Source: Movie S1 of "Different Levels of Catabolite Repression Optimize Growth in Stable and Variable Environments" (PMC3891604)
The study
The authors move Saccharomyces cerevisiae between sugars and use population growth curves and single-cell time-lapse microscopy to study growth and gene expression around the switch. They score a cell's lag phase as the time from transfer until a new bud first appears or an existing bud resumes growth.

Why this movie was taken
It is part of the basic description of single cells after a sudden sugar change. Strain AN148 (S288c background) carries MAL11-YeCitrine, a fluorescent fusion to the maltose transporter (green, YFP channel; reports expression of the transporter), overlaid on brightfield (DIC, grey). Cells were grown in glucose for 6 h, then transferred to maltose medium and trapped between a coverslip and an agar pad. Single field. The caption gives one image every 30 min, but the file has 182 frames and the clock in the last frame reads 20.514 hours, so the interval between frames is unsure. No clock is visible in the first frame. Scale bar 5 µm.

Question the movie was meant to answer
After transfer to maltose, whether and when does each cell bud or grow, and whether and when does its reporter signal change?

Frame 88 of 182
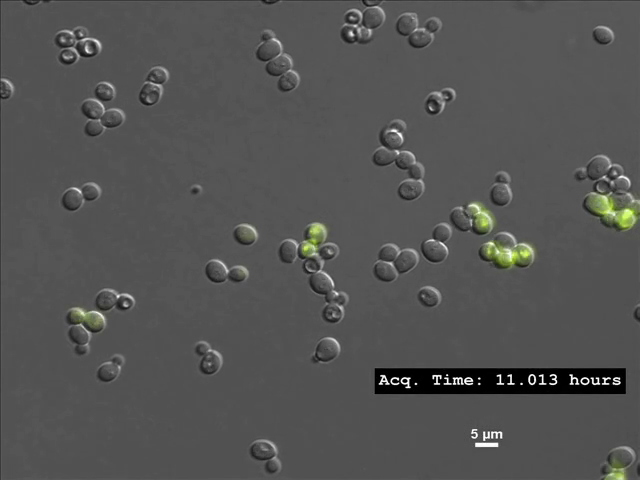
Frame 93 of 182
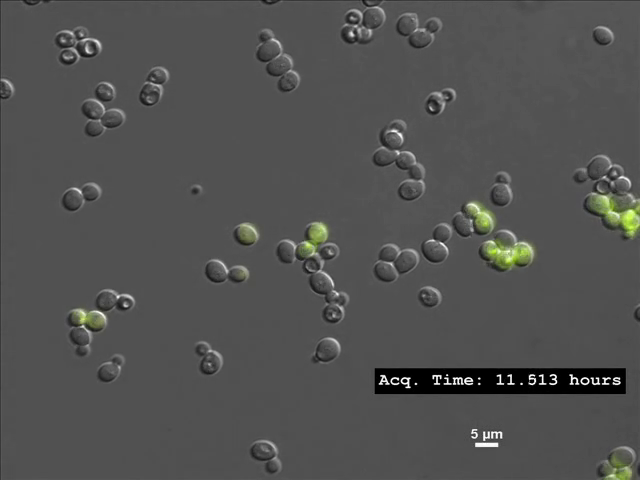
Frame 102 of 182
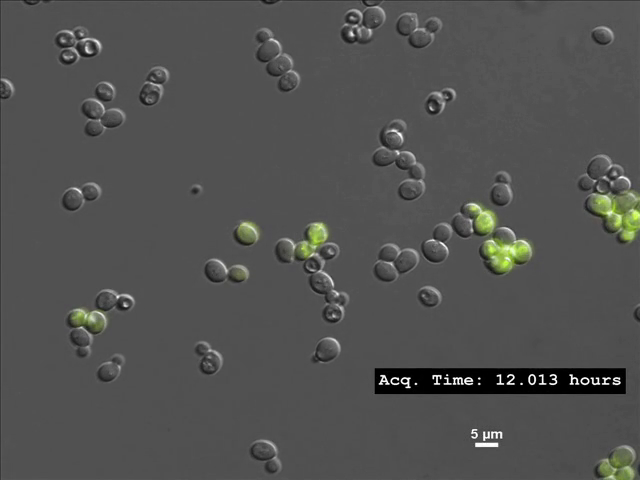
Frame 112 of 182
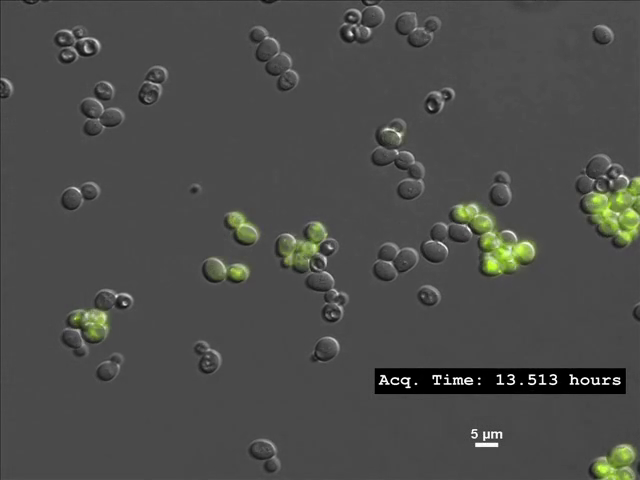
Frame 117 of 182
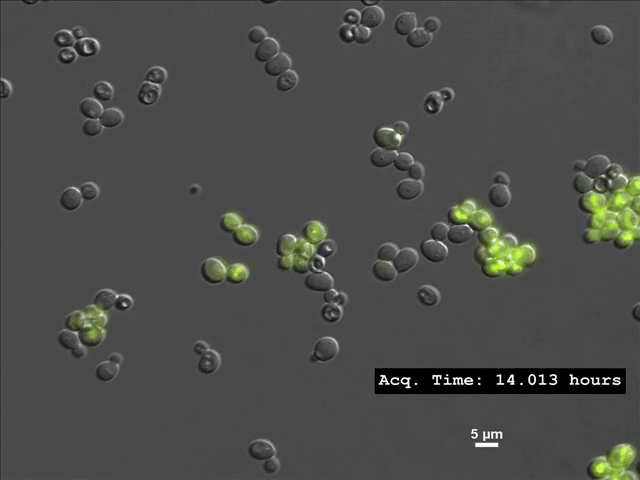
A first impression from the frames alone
Three cells grow or bud for about 1 to 7 h before any Mal11-YeCitrine is visible. Seen: the far-right cell makes a bud by 10.5 h and a second by 13.5 h while dark, and turns positive only at about 15.5 h. The upper-chain cell regrows a stalled bud from about 10.5 h and starts another at 16.0 h, with signal from 17.5 h. The lower-central bud swells from 16.5 h and shows signal from 17.5 h. This is a second route out of arrest, growth first and reporter later, and a reporter-only score would misdate these escapes. Known from other work: a slow phase before MAL induction can occur without MAL genes (PMC6211830). Inference: respiration, stored carbohydrate, another maltose transporter or subthreshold Mal11 fuels it.

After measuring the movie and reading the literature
A few yeast bud before the maltose reporter shows
After a switch from glucose to maltose, two of about twenty yeast cells that could be scored clearly budded 5 to 7 hours before their maltose-transporter reporter became visible, a slow early growth phase already reported in a 2018 paper.

Yeast moved from glucose to maltose must make a maltose transporter and maltase to grow well. The movie tags the transporter, Mal11. The first reader saw three cells bud before the tag is visible. The tests that would settle why (MAL-deleted cells, antimycin, raw YFP) cannot be run on this file; the cause is inferred.

The order of events can be checked. The file is 38 half-hour images, each repeated. The far-right mother starts a bud at 10.5 h and shows zero displayed signal to 14.0 h, clear only at 15.5 h; its daughter reads 9 units at 14.0 h. The upper-chain cell enlarges a stalled bud from about 10.5 h, pauses from 13.5 to 15.5 h, starts another bud at 16.0 h and shows signal at 17.5 h. The lower-central bud leads by only 1-1.5 h, weak on a clipped display.

These cells are a minority. Of 20 founder cells whose order I could read by eye, 2 clearly grow first, 2 are weak candidates, 2 are ambiguous and 14 turn green first. This agrees with the paper's statement, beside stills of this same field, that first budding correlates with reporter activation; it does not mention the exceptions. The warning about reporter-only scoring does not touch the study, which scored budding by eye.

It is not shown to be a separate route: all four clear or weak cases later turn green. Nor is faster growth after signal shown. The upper-chain family grows at about 0.09-0.12/h early, zero in the pause, 0.13-0.16/h in the last dark interval and 0.15-0.17/h once green, after subtracting an assumed area for its non-growing neighbours. That late dark interval may already be driven by Mal11 below the display threshold, given heavy camera binning and low lamp power.

The phenomenon is in print. Cerulus et al. (PMC6211830), with Mal11 and Mal12 tags in the same shift, found many cells whose MAL induction follows slow growth, usually under a doubling, and showed that cells without MAL genes still enter that phase. They tie lag to respiration. Slow growth before induction is thus the best explanation for the two clear cells (about 65%), with undetected Mal11 the main rival (about 22%).

Four other movies could not test the order. What remains new is one cell's pause between two dark buds. The finding is correctly seen in two cells, uncommon here, and already explained elsewhere; I score it low.

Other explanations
1) Mal11-YeCitrine below display threshold: about 22%. For: clipped, compressed overlay, 8x8 binning and 25% lamp, and the near-induced growth rate of the upper chain in its last 2 dark hours. It could fully explain the 1-1.5 h lower-central lead and the last dark hours of the upper chain. Against: 5-7 h leads; MAL-deleted cells still grow slowly. Cannot be excluded without raw YFP.
2) Ethanol or sugar from growing neighbours: about 10%, compatible with the main reading. For: far-right mother adjoins green growing cells; the authors say fermenting neighbouring wells alter lag (plate wells). Against: the upper chain is isolated. Not tested.
3) Focus, drift or segmentation artefact: under 3% for the two clear cells (whole buds appear); about 15% for the small early lower-central rise.
4) Another transporter or stored carbohydrate: no evidence, not testable here.

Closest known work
NEAREST, opened: PMC6211830 (Cerulus et al., eLife 2018; text only, figures not viewed). Same: glucose-to-maltose shift, Mal11- and Mal12-yECitrine, single-cell time-lapse, slow growth before MAL induction in many cells, usually under 2-fold; MAL-deleted strain enters the slow phase. Differs: microcolony area rather than hand-read bud times, different pregrowth. Left as new: only the pause between two dark buds in one cell.
PMC3640066 (Boulineau 2013; opened): E. coli glucose to lactose; reporter lags growth recovery, slow growth on medium contaminants. Other organism and sugar.
PMC12642563, PMC13622002 (abstracts only): arresters and recoverers in yeast; the abstracts seen do not address reporter order in maltose.

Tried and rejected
Withdrawn from my first version: that every growth-first cell grows faster after turning green. I had measured only the upper chain, and as a specific rate the last dark interval almost equals the rate after signal. Also corrected: the upper chain has three cells plus a bud, not four.
Rejected: a separate second escape route; all four clear or weak cases later turn green. Splicing or clock gaps. Neighbour spill as the far-right mother's late signal: its box is zero to 14.0 h while a box nearer bright cells reads 1-15; spill can affect its daughter and the second far-right cell. The first crops missed the target cells and were redone. The cell at 430,295 was dropped as a control because its signal and area rise come from a neighbour. Other movies as controls: unsuitable.

